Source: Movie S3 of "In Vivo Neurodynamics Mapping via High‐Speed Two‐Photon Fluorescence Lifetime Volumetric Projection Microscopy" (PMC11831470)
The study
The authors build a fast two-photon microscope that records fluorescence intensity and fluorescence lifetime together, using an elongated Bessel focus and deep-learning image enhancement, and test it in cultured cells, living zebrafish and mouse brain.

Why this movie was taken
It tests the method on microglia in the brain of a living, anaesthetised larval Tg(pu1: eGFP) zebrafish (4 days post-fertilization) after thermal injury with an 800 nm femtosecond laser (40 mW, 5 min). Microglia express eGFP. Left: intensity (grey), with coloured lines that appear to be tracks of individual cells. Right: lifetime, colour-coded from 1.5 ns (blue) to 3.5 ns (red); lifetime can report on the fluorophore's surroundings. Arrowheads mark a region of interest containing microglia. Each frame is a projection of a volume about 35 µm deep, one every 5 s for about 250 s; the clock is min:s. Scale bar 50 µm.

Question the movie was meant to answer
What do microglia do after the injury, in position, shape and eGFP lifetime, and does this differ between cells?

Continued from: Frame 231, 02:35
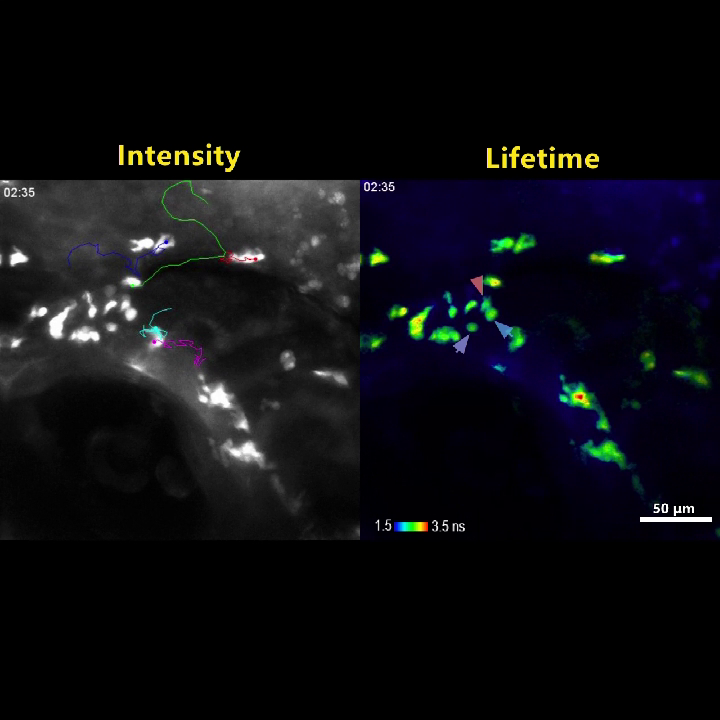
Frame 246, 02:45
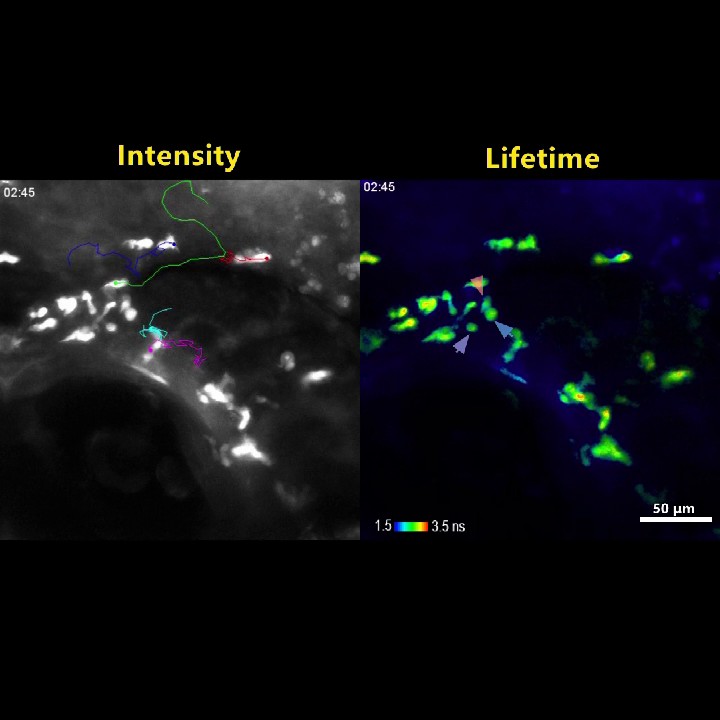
The myeloid cells link up and let go again within 10 s. The upright curved cell beside the trio stretches toward its neighbour, the two form an arch by 02:40, and by 02:45 the arch has broken into compact bodies, two with longer-lifetime centres. A cell right beside the trio then sends a thin, dim process toward the flat body, probably by actin assembly. Labelled area within about 40 µm of the heated trio peaks here, at about 2.2 times its starting value, which strengthens the case for recruitment. The trio keeps its place and intermediate lifetime.

Along the border, the brightest cell holds its long-lifetime core at 02:40 but largely loses it by 02:45, as its "tail" separates into a hooked body with its own longer-lifetime centre. That tail was therefore probably a neighbouring cell, or a piece of one. Near the trio, the crowded tracked cells extend a hooked process that becomes a beaded chain.

The U-turn cell advances about 11 µm and thins, circling the trio at about 24 µm; the overlying arrowhead obscures its lifetime. Its old partner creeps about 7 µm the opposite way, its leading end long in lifetime, so it is slow rather than truly stationary.

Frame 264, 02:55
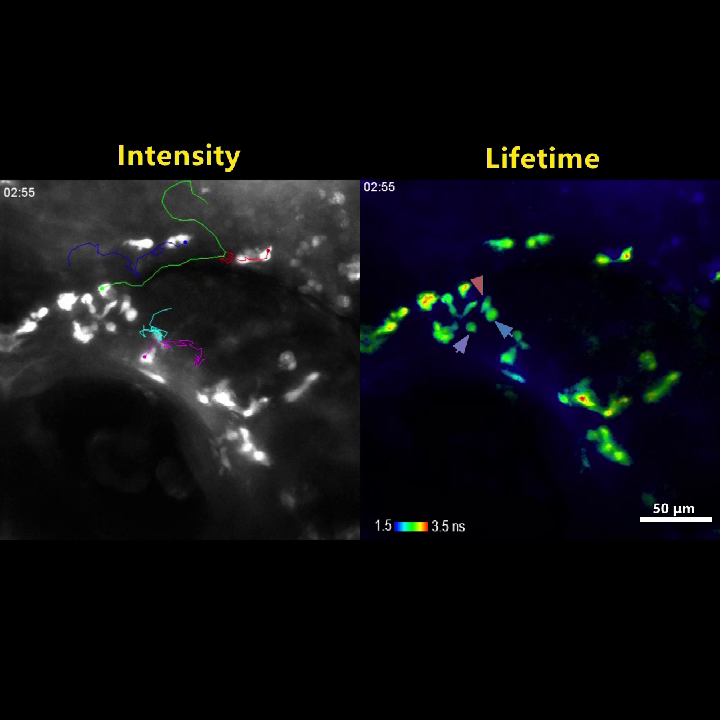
The myeloid cells beside the trio now form a loose rosette, and the U-turn cell has reached its rim. It crawls about 10 µm in 10 s while drawing in from a spindle to a compact body. Clear of the arrowhead, it shows a long-lifetime core. By 02:55 two neighbours aim stalk-like processes at one point among them, with a dimmer process from the flat body. Microglia in other studies converge processes on damage or debris. The heating was placed in this region, so damaged cells are a plausible target, but no debris is visible. The trio keeps its place and intermediate lifetime.

Along the border, the brightest cell links to the next cluster at 02:50. By 02:55 the link has broken, and the cell regains a strong long-lifetime core, which favours contact or overlap over fusion.

The former crescent forks, then pulls about 8 µm away from its partner, probably selecting one actin front. The U-turn cell's old partner narrows into two lobes joined by a thin bridge, its leading lobe longer in lifetime.

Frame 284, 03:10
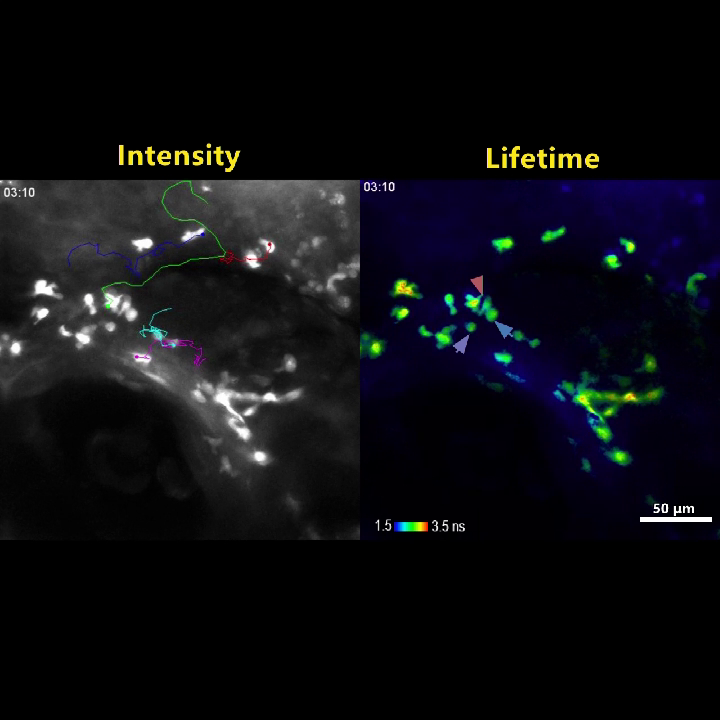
The U-turn cell enters the rosette, moving about 11 µm inward by 03:05. By 03:10 it has turned sideways and abuts the neighbours beside the trio, with a long-lifetime patch where they crowd together. The neighbours' stalk-like processes have meanwhile largely pulled in. This strengthens the idea of local attraction, but a rosette cell with a long-lifetime core leaves in the opposite sense, spreading a dim front at 03:05 and shifting about 19 µm away by 03:10. Its core first intensifies, then breaks into patches as it spreads. The trio stays put at intermediate lifetime.

The U-turn cell's old partner now appears as two bodies without a bridge, so the "lobes" were probably neighbouring cells. The former crescent crawls about 13 µm farther from its companion as a thin spindle, and the two crowded tracked cells part.

Beyond the dark region, an elongated cell links with the central body in a straight arm about 50 µm long, probably end-to-end contact or overlap; the strong core fades into moderately long lifetime spread along it.

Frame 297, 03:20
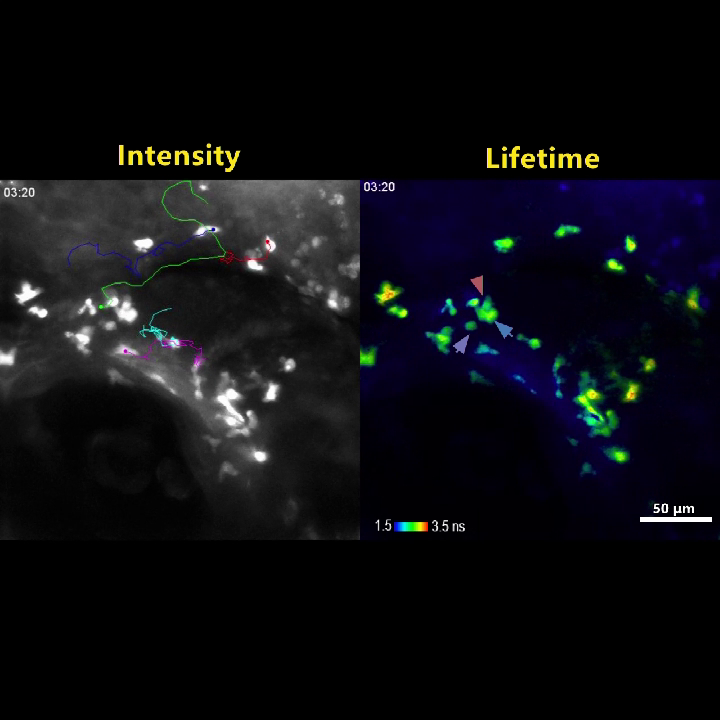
The U-turn cell's stay in the rosette does not settle into lasting attraction. Its tracked position slips about 5 µm back to the rim by 03:20, between the cluster and a neighbour that has forked, so its outline is uncertain. The long-lifetime patch sharpens at 03:15, then weakens. The lone small trio cell stays still but dims and shortens slightly in lifetime, from about 2.5 to 2.3 ns, as more background in its signal would predict.

Beyond the dark region, the 50 µm arm is gone by 03:15. It leaves an isolated cell with a long-lifetime core and a patchy central group, supporting contact or overlap over one long cell. From 03:15 a thin, short-lifetime strand runs from the group's border side toward the two tracked border cells, and becomes beaded.

One tracked border cell crawls about 8 µm while dimming and shortening in lifetime, as thinning or leaving the imaged depth would predict. Beyond the dark region, a hooked cell that has entered from the field's edge compacts and gains a core. The former crescent splays at 03:15, then advances about 8 µm as a streak.

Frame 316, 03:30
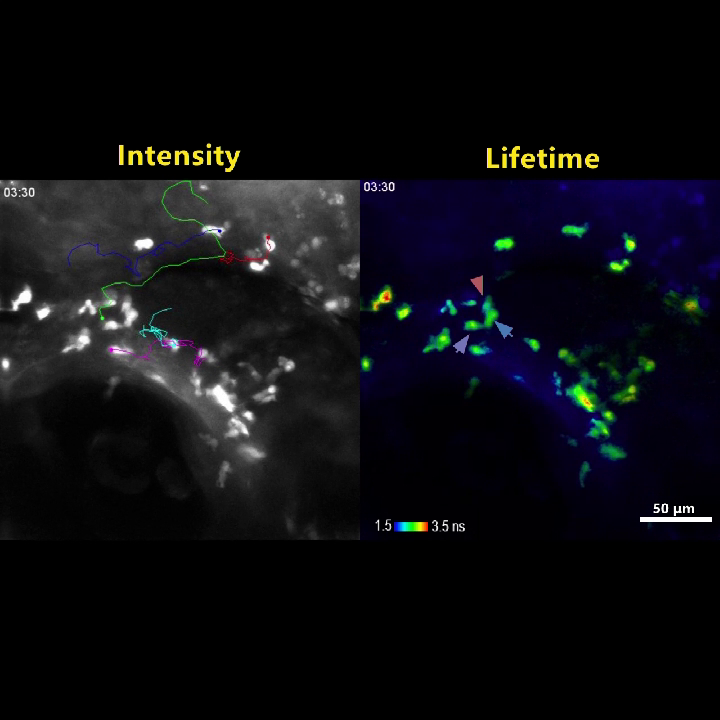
The lone small trio cell, still since the start, now joins the remodelling. By 03:25 it widens into a short bar, and by 03:30 it meets the foot of the column-like neighbour in a hook, still at intermediate lifetime. Its quietness was therefore not a fixed state, unless the bar includes the U-turn cell, whose tracked position slides about 8 µm beside it. The rest of the rosette thins, and its long-lifetime patch disappears.

The tracked border cell crawls another 9 µm but brightens and regains intermediate lifetime. Its fading at 03:20 was thus temporary, probably thinning or a brief excursion in depth. The flat body draws in, then sends a tail away from the rosette.

Beyond the dark region, the central patches gather into a bulky body with an elongated long-lifetime core, while the isolated cell loses its core as it spreads into a chain. At the far edge on the other side, the cell that left the rosette at 03:10 draws from a hook into a more compact body around the longest-lifetime core in view, again fitting compaction. The former crescent advances only about 4 µm.

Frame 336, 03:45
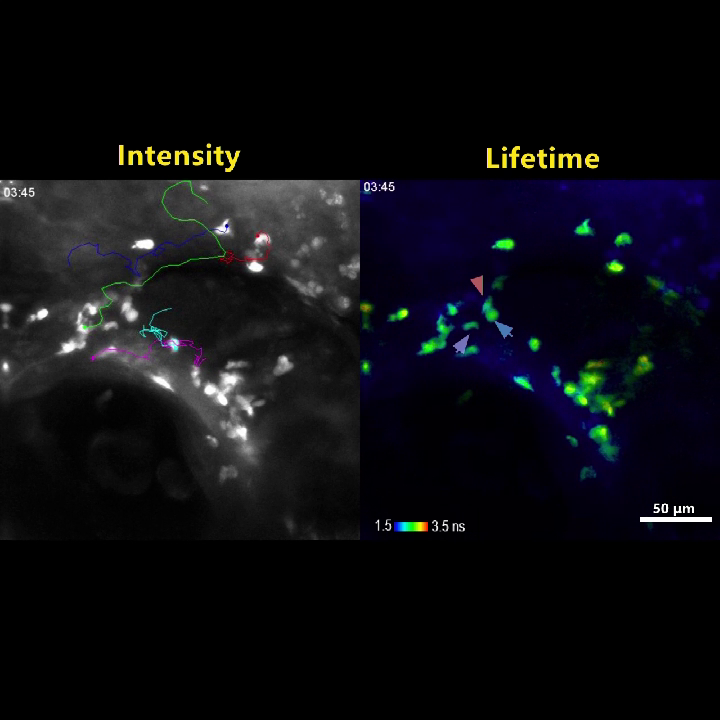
The small trio cell's contact is brief: by 03:40 it has left the column-like neighbour and rounded into a bright body, which shrinks and dims by 03:45. It stays at intermediate lifetime and hardly moves, so reshaping need not mean migration. The U-turn cell crosses the rosette, its track shifting about 13 µm into a chain with the flat body. Labelled area within about 40 µm of the heated trio falls from about 1.9 to 1.6 times its starting value, so the gathering partly disperses, and for this cell the rosette looks more like a crossing point than a fixed target.

The tracked border cell crawls about 13 µm, dimming and shortening in lifetime again. Between it and the central group, a dim, short-lifetime body becomes a bright spindle of longer lifetime along the tissue edge. These opposite changes fit background mixing as cells thin, thicken or shift in depth.

The far-edge cell stretches and largely leaves the field, taking its long-lifetime core with it. The bulky central body branches, then breaks into moderately long-lifetime patches. The former crescent advances about 6 µm and raises a pointed protrusion, while the U-turn cell's old partner arches into its neighbour, then separates.

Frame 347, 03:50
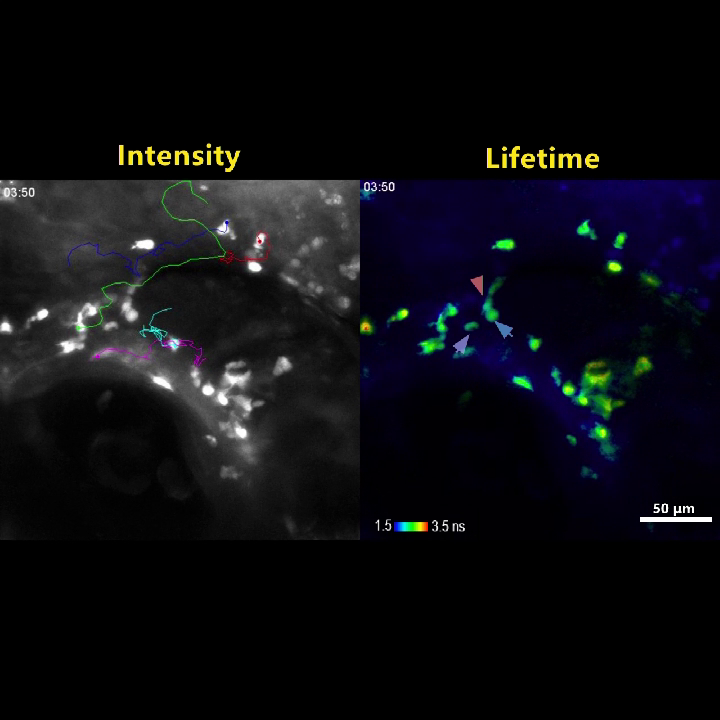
The U-turn cell leaves the crossing point again and changes partners rather than settling with the flat body. Its track shifts about 5 µm toward the far edge, and by 03:50 it lies in an arched link with its upper neighbour, while the link to the flat body thins. On the trio's other side, the column-like cell and a dim, previously separate body form a strand about 25 µm long at intermediate lifetime, probably through process extension or depth overlap. The small trio cell holds its place, and the tracked border cell nearly stops.

Beyond the dark region, the broken central patches open into a ring around a dark centre, its rim moderately long in lifetime. A phagocytic cup or vacuole could look like this, but so could two curved neighbours.

A cell at the far edge again shows the longest-lifetime core in view. It may be the one that left at 03:45, but its identity is uncertain, and its rounded outline is unreliable because the outermost few micrometres of the image mirror their inner neighbours. The former crescent shifts only about 3 µm.

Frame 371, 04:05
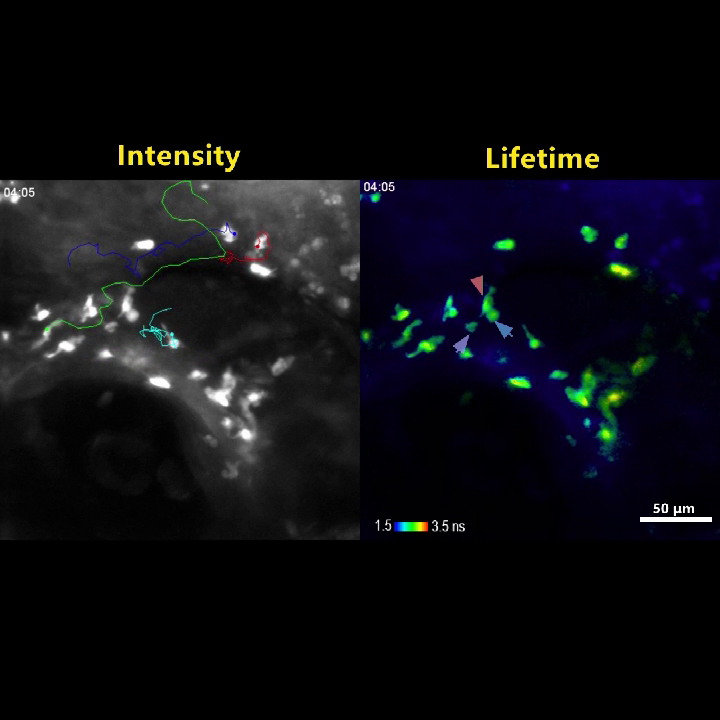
The U-turn cell leaves the rosette for good within this view, so for it the site was a crossing point rather than a lasting target. It crawls about 17 µm toward the far edge by 04:00, then about 7 µm more, stretching into a thin, curved body, probably behind an actin-rich front. Other cells stay: labelled area within about 40 µm of the heated trio is still about 1.8 times its starting value. The column-like cell gathers into a brighter, tapered body, while the small trio cell holds its place but dims. The trio's lifetimes are now about 0.1-0.4 ns shorter than at the start.

The tracked border cell reverses about 5 µm, brightening and regaining intermediate lifetime, so its fading was again temporary. A tracked cell near it stays put but raises a thin process, more like probing than migration.

Beyond the dark region, the ring opens to a C by 04:00 and breaks into a branched body and a hooked one with a long-lifetime centre. That favours curved neighbours over a phagocytic cup or vacuole.

The former crescent shifts about 9 µm and rounds up. A cell near it meets a dim, longer-lifetime body that crawls in from the side; by 04:05 the two share one elongated outline of longer lifetime, as contact or overlap would predict. The far-edge cell largely exits, taking its core with it.

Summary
The labelled cells are myeloid, probably mostly microglia, and they move and reshape by what is probably actin-driven protrusion and actomyosin retraction. On balance they gather beside the arrowheaded trio, in the region the paper's legend gives as heated: labelled area within about 40 µm rises to 1.8 times its starting value by 00:45 and 2.2 times by 02:40, then partly disperses and ends near 1.8 times. The U-turn cell turns back by 00:45-00:55, meets a slow neighbour at 01:20-01:35, crosses the rosette beside the trio at 03:05-03:50 and heads away by 04:05, a net shift of about 140 µm. The former crescent shifts about 115 µm in roughly the opposite direction, away from the trio in the end. Both drawn tracks pass through merged outlines (01:20-01:35; 02:00-02:30; the rosette), so they may join parts of different cells. The trio hardly changes place, although one member reshapes at 03:25-03:45.

Contacts usually dissolve within 5-20 s, so brief touching or overlap in depth fits better than fusion or stable clustering. Long-lifetime cores appear and fade over seconds.

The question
Position and shape differ strongly between cells: long-distance crawlers, slow cells and the nearly fixed trio share one field. The study's uninjured larva, on the same clock, is far quieter: the labelled outline at one moment overlaps that 10 s later by 89%, against 49% here. Greater motility and the gathering at the heated region fit an injury response, but each condition is shown by one fish, at different magnifications, and there is no pre-injury or sham record.

Lifetime differs between cells and also falls with time. Signal above 3 ns is common until about 00:30, almost gone at 01:45-02:25, and only partly returns. Pixels of equal brightness end roughly 0.1-0.2 ns shorter, both near the trio and far from it, while the uninjured larva stays near 2.5 ns. In the kymograph, the old partner's signal starts long, falls, and rises only while the U-turn cell touches it near 01:20-01:35. Lifetime does not simply follow motility: crawlers and stationary cells can both be intermediate.

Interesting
First, the U-turn cell's net speed, about 0.6 µm/s, exceeds the 0.18 µm/s reported for microglial processes advancing toward a brain laser injury (PMC11487088) and about 4 µm/min for neutrophils on the larval heart (PMC7604347). The clock may be compressed, or some cells may not be microglia. I am confident of the mismatch, not the cause. Raw timestamps, plus microglial (p2ry12) and neutrophil (mpx) reporters, would test this.

Second, across cell bodies lifetime tracks brightness but not how compact the outline is, so background mixing probably drives much of the rapid flicker. It cannot easily explain the slow fall at matched brightness. A change around eGFP is possible: GFP lifetime fell from 2.65 to 2.29 ns in cultured cells after radiation damage, with higher viscosity as the proposed cause (PMC9829731). Depth shifts or lens heating remain alternatives. I am moderately sure of the fall, not of its cause. Background-corrected two-component fits, a volume dye and a sham-heated larva would separate these.

Third, cells gather at the heated region, yet some cross it and leave. A damage cue, a physical route or chance could do this; my confidence in a cue is moderate to low. The immobile, rounded, slowly dimming trio could itself be heat-damaged. Marking dying cells and vessels, moving the heated spot, sham controls and P2Y12 blockade would distinguish these.

